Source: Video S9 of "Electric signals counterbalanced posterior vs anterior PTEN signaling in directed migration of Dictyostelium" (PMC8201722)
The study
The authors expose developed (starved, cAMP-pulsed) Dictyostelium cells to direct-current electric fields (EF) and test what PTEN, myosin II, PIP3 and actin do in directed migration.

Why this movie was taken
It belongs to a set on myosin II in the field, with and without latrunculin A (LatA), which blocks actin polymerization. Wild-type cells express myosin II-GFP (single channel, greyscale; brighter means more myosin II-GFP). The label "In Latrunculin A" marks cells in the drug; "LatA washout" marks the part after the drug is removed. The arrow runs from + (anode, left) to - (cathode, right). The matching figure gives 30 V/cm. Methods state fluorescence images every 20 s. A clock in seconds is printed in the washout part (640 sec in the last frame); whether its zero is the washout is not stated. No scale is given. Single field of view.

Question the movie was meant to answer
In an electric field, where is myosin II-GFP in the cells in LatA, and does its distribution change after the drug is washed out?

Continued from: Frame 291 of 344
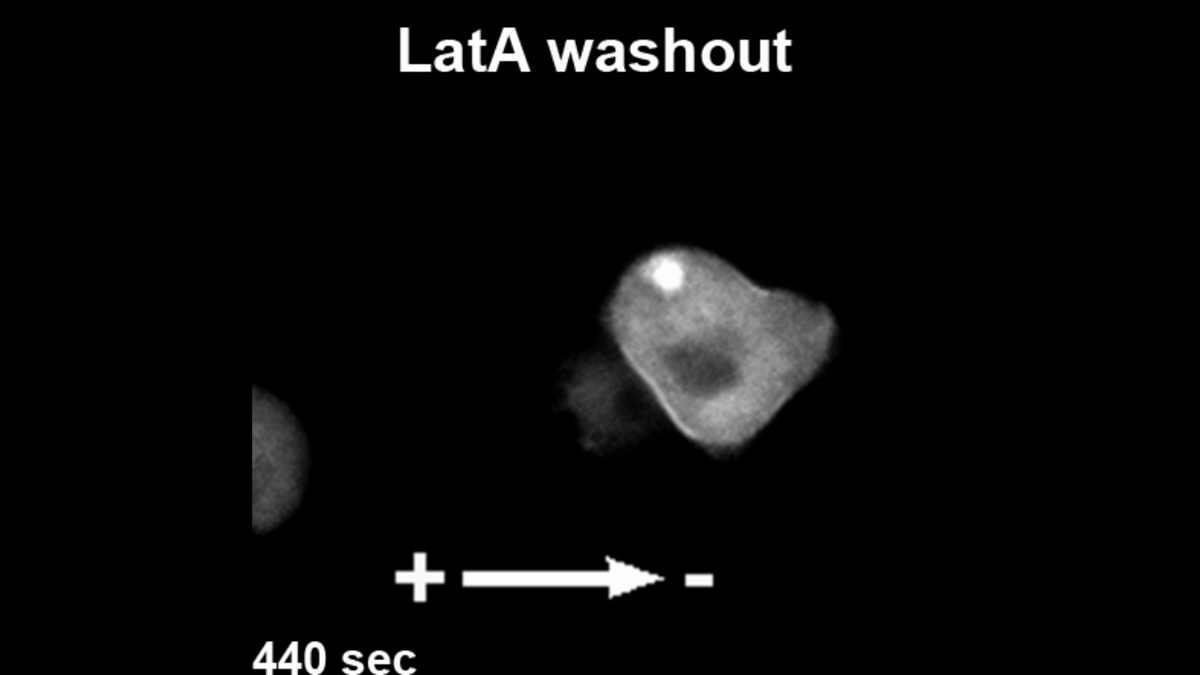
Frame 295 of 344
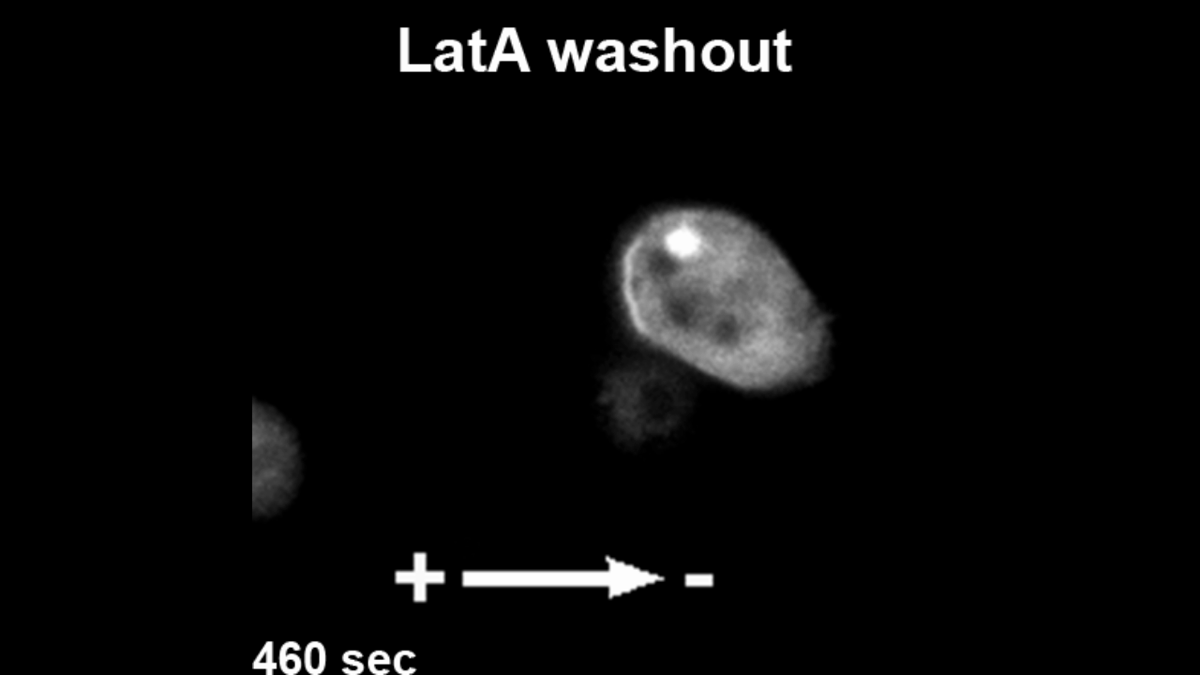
The large cell rebuilds its myosin II rear in a new place, on the cortex facing the anode most directly. The upper stretch that was bulging and rimless at 440 s now carries a thick, continuous myosin II-GFP line, while the lower flank beside the faint cell has lost its line. The cluster moves much less than the rim, so whole-cell rotation alone is unlikely. Filaments probably left one cortical stretch while others assembled nearby. Last interval's loosening was therefore temporary, and contact with the faint cell is unlikely to sustain the rim.

The cell withdraws its lower corner and loses the notch, becoming a smoother oval with a broad, rimless cathode-facing end. It shifts mainly sideways, by about a quarter of its diameter, while its front barely advances, so polarity outpaces directed travel.

The dark region now appears as several patches, so it was probably not the nucleus alone, though a focus change could contribute. A pocket beside the cluster also returns, consistent with vacuole refilling. The faint cell continues cathodeward.

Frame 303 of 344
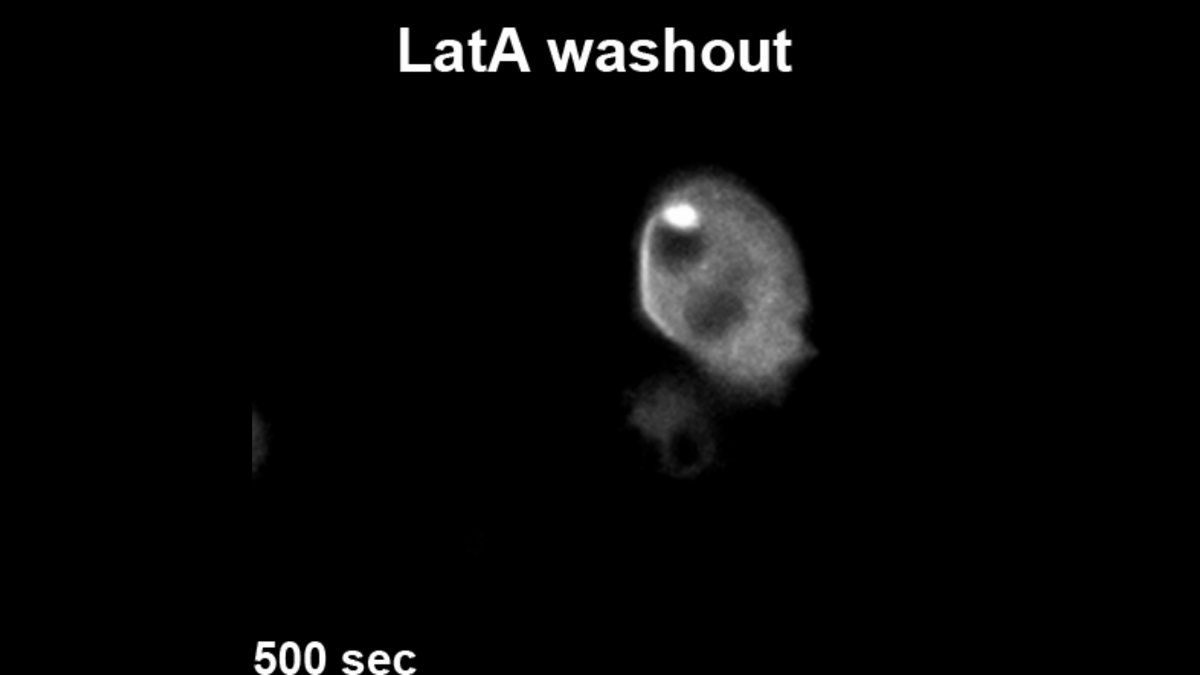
The large cell slips back, then pulls in its myosin II rear without advancing its front. By 480 s the whole cell has shifted anodeward by about 6% of its diameter, and its anode-facing rim is kinked and broken, with one bright spot at its lower end, as if the cortex had buckled or partly detached, although that edge is also blurred. By 500 s the rim is again taut and continuous, running from the cluster down onto the lower flank, so filaments probably reassembled quickly on the recovering actin.

As the rim tightens between 480 and 500 s, the rear advances by roughly a sixth of a cell diameter, while the cathode-facing end stays in place with a ragged, rimless edge. The cell therefore shortens along the field and extends sideways, suggesting myosin II contraction at the rear with weak front protrusion. The cluster flattens against the rim's upper end, possibly linked to cortical actin, beside an enlarging pocket consistent with vacuole filling.

The dark patches look like one rounded region again, making a nucleus more plausible than my last note suggested. The faint cell continues cathodeward and sideways, while the third retreats anodeward, so the cells still do not respond uniformly.

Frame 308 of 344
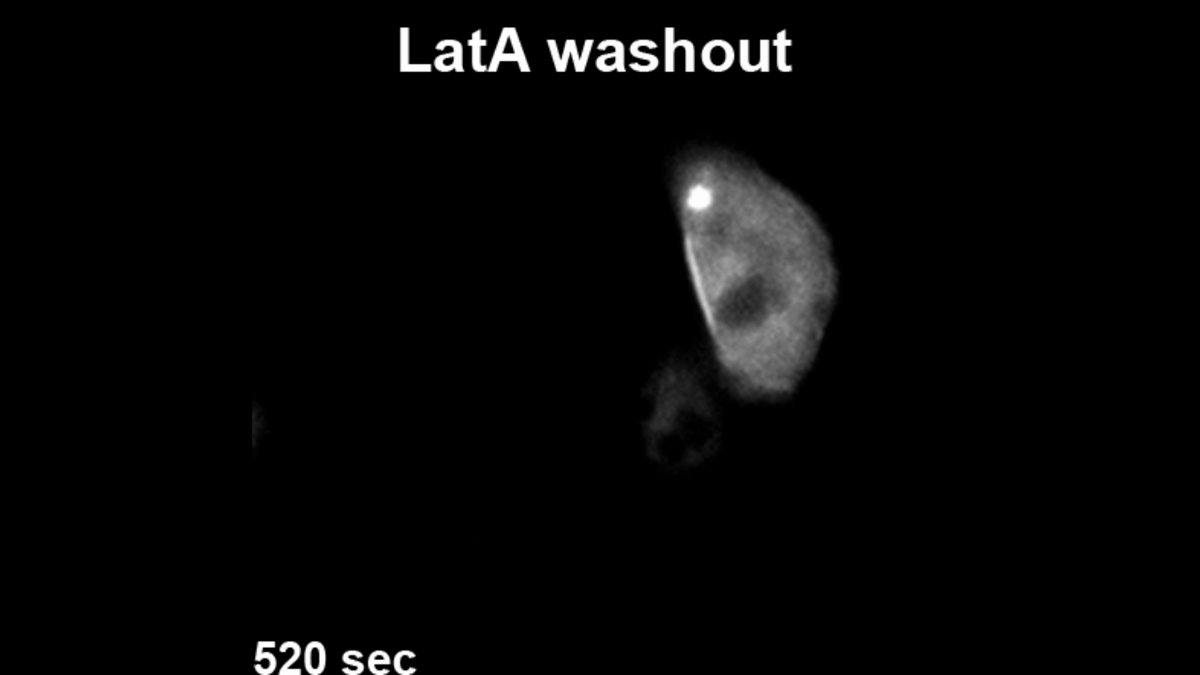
The large cell now couples its myosin II rear to clear cathodeward movement. Its anode-facing cortex pulls straight under a thin, continuous myosin II-GFP line, and the middle of this rear advances by about a quarter of the cell's width in 20 s. The ragged front rounds into a broad, rimless arc and advances somewhat less, while the nucleus-like region moves forward too, so the whole cell translocates. Recovering actin probably drives the broad front while myosin II tension flattens the rear.

The rim covers only the central rear: it has left the lower flank and no longer reaches the upper end, where a faint, rimless bulge extends. Weaker contraction there could allow bulging, though that end is also out of focus. The cluster advances as a smaller, rounder body separate from the rim, weakening my suggested link between them. The adjacent pocket shrinks, consistent with vacuole emptying.

The faint cell makes no measurable cathodeward advance and instead moves sideways by about a fifth of its diameter, while the third recedes anodeward, arguing against uniform drift.

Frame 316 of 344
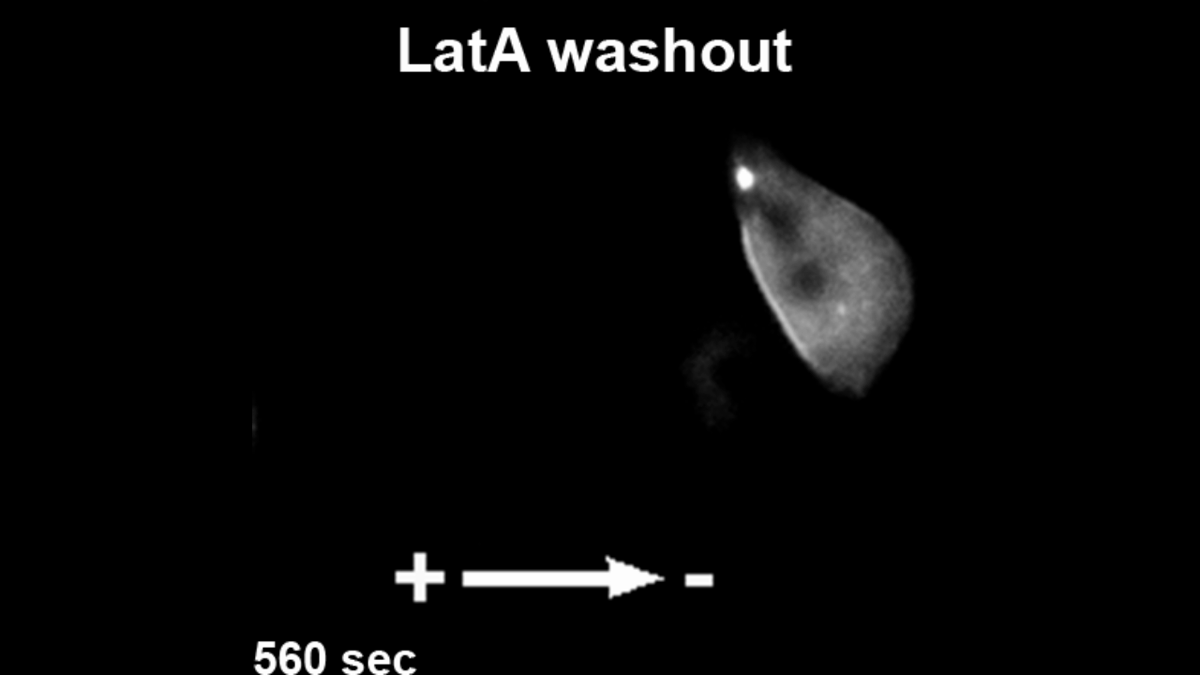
The large cell sustains directed migration while its myosin II rear lengthens. Front, nucleus-like region and central rear each advance cathodeward by roughly 40–50% of the cell's width in 40 s. At 540 s the anode-facing rim is thick and slightly kinked near its upper end. By 560 s it runs smoothly down the lower rear, nearly doubling its 520 s length, and that stretch moves forward fastest as it straightens. Myosin II filaments are probably assembling on recovering actin there and pulling in the lower rear, while actin extends the broad, rimless front.

The cell tapers into a tail holding the cluster, which advances less than front or nucleus. It may be a dense actomyosin remnant trailing in the tail, but it stays separate from the rim. The neighbouring pocket enlarges, probably a vacuole refilling.

The faint cell also moves cathodeward, dimming, perhaps out of focus. The large cell pulls away from it yet keeps its rim, so contact is not required. Because travel continues without the arrow, its disappearance is probably annotation, not field loss.

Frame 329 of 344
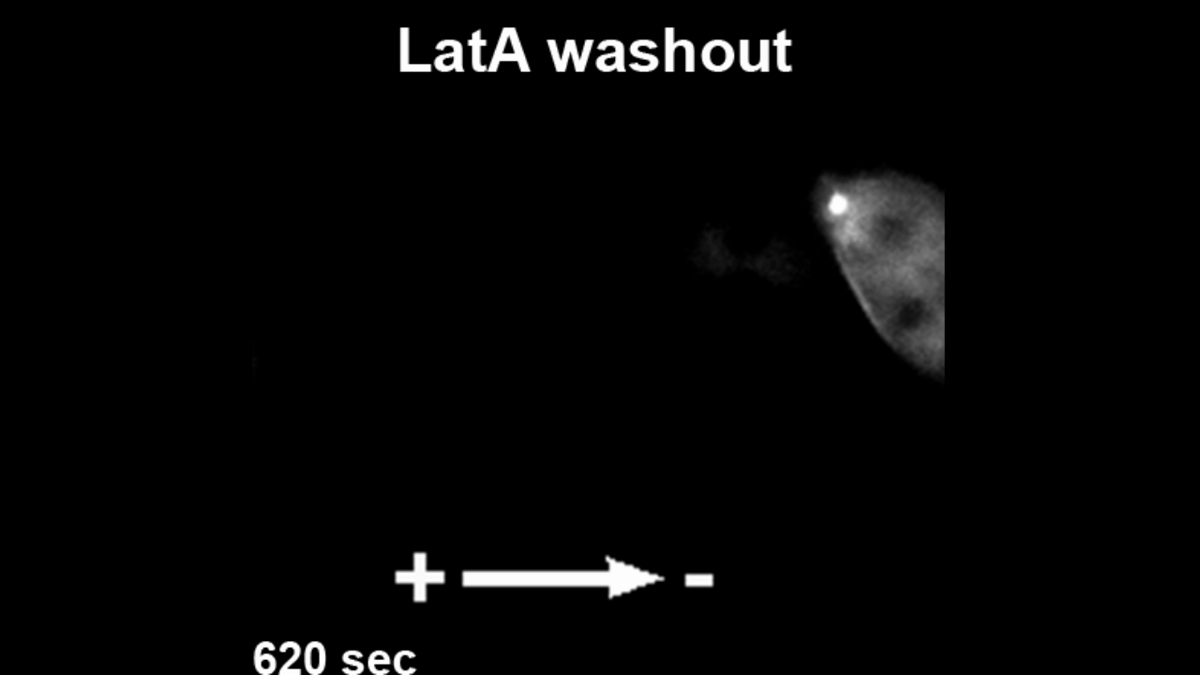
The large cell keeps advancing toward the cathode while its myosin II rear thins, so sustained travel does not need a stronger rim. Between 560 and 580 s, with its edges equally sharp, the rim's excess over the cytoplasm falls by about half; filaments probably leave the cortex as tension eases. By 620 s the line is fainter still and shorter, but the cell body dims in step and the rim's contrast stays level, so focus or bleaching can explain that later part. The nucleus-like region and cluster each advance by roughly 60% of the cell's width in 60 s, with longer steps after 580 s than before. From 600 s the front is outside the field, so actin-driven extension can only be inferred.

The cluster now keeps pace with the nucleus instead of trailing, still separate from the rim within the narrow tail. Brighter cytoplasm replaces the adjacent dark pocket by 620 s, consistent with vacuole emptying or displacement.

The faint cell travels mainly sideways, opposite to the large cell's sideways shift, which argues against uniform drift. It elongates along the field without a visible rim.

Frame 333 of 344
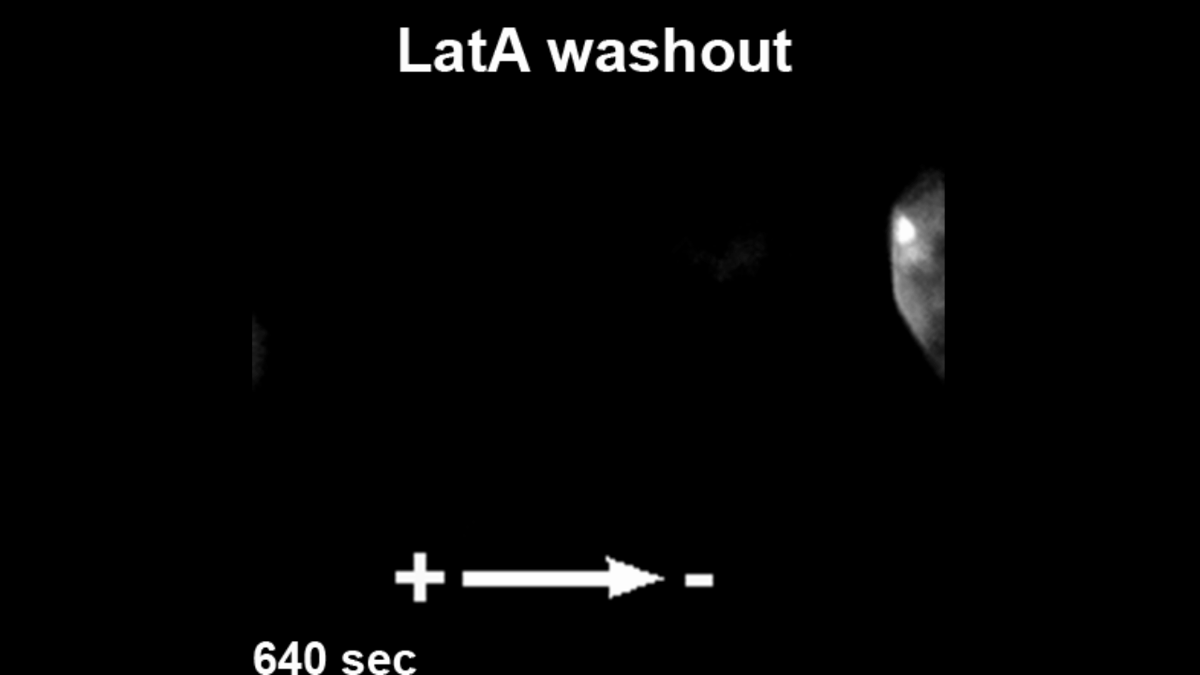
The large cell pulls in its tail and forms a blunt rear under myosin II as it keeps moving cathodeward. The narrow anode-facing end advances by roughly 40% of the cell's width in 20 s, while the lower flank moves much less, so the rear straightens across the field. A thin myosin II-GFP line runs down it from beside the cluster onto that flank. It looks brighter than at 620 s, but so does the cytoplasm beneath it, so the rear has not clearly gained myosin II; existing tension on recovered actin probably suffices for the retraction. The cluster travels with the tail and presses close to the cortex, perhaps rejoining the contractile network, though the rimless upper end is out of focus.

The faint cell dims and withdraws its cathode-facing end, while the third edges back into the field.

Overall, myosin II lacked a cortical rim in LatA and gained a shifting, mostly anode-facing one after washout, clearly in one cell only. Without a field-free comparison, this movie cannot show that the field positioned it.

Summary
In crawling Dictyostelium, actin pushes out the front while myosin II filaments, bound to cortical actin, contract the rear. In LatA both cells are round, and myosin II-GFP is mostly cytoplasmic apart from small cortical foci that come and go in both. By 20 s on the washout clock, the large cell has gathered myosin II into clusters, probably as actin reassembles, though the recording was probably interrupted just before. The smaller cell moves first toward the anode, then toward the cathode. In the large cell a protrusion forms and retracts, and a thin myosin II rim appears on the anode-facing cortex at 240 s, before net travel. The rim extends by 260–280 s. From 320 to 360 s it partly shifts to a flank and the cell slips back. By 420 s a continuous rear and a rimless cathode-facing lobe accompany renewed advance. The rim is partly lost, relocated and kinked between 440 and 480 s, then tightens by 500 s as the rear pulls in. From 520 s the cell moves steadily cathodeward, and its tail retracts under a thin rim at 640 s. Contraction behind actin-driven protrusion is the likely mechanism; actin itself was not imaged.

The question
Partly answered. In LatA, myosin II-GFP is mainly cytoplasmic, without a cortical rim or stable field-aligned polarity (frames 1–29); foci wander and disappear. A companion LatA movie agrees: its large cell never forms an anode-facing rim, only brief spots, several on the cathode side, whereas untreated cells in the field carry a rim along the anode-facing rear. After washout the distribution clearly changes in the large cell: myosin II lines mostly the anode-facing cortex (frames 164–215, 286, 303, 308–316, 333), although the rim shifts and sometimes reaches the flanks. The rim is a small share of the cell's signal, so most myosin II stays off it. This fits a need for actin in cortical recruitment. Only one cell shows it convincingly; the others are faint, and acquisition or focus probably changed after 0 s and after 240 s. Without a field-free washout or a field reversal, the movie cannot show that the field set the rim's side.

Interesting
1. A compact myosin II spot recurs at one place through many rim changes and later travels with the cell, but it is not constant: it fades to about a quarter of its excess between 280 and 340 s and is strong again by 420 s. It could be an actomyosin remnant that exchanges myosin II, or one that leaves and re-enters focus. In other work, myosin II whose filaments resist phosphorylation-driven disassembly (3xAla) piles up at the rear (PMC12849310). FRAP with an F-actin marker, and that mutant, would test this.

2. The rim moves between neighbouring cortical stretches within about 20 s (440–460 s), while the cluster moves about a fifth of a cell diameter, much as the cell body does. This suggests local filament turnover rather than rotation, with moderate confidence because focus varies. Faster confocal imaging with photobleaching, and heavy-chain kinase mutants, could separate the two.

3. Cathodeward travel is not matched to visible rim strength: faint cells advance without a detectable rim, and the large cell keeps advancing after its rim contrast halves (560–580 s). Protrusion may steer while myosin II mainly shapes the rear. Confidence is low, given weak expression and dimming. Tracking myosin II-null and rescued cells after washout, with and without field, would test it.

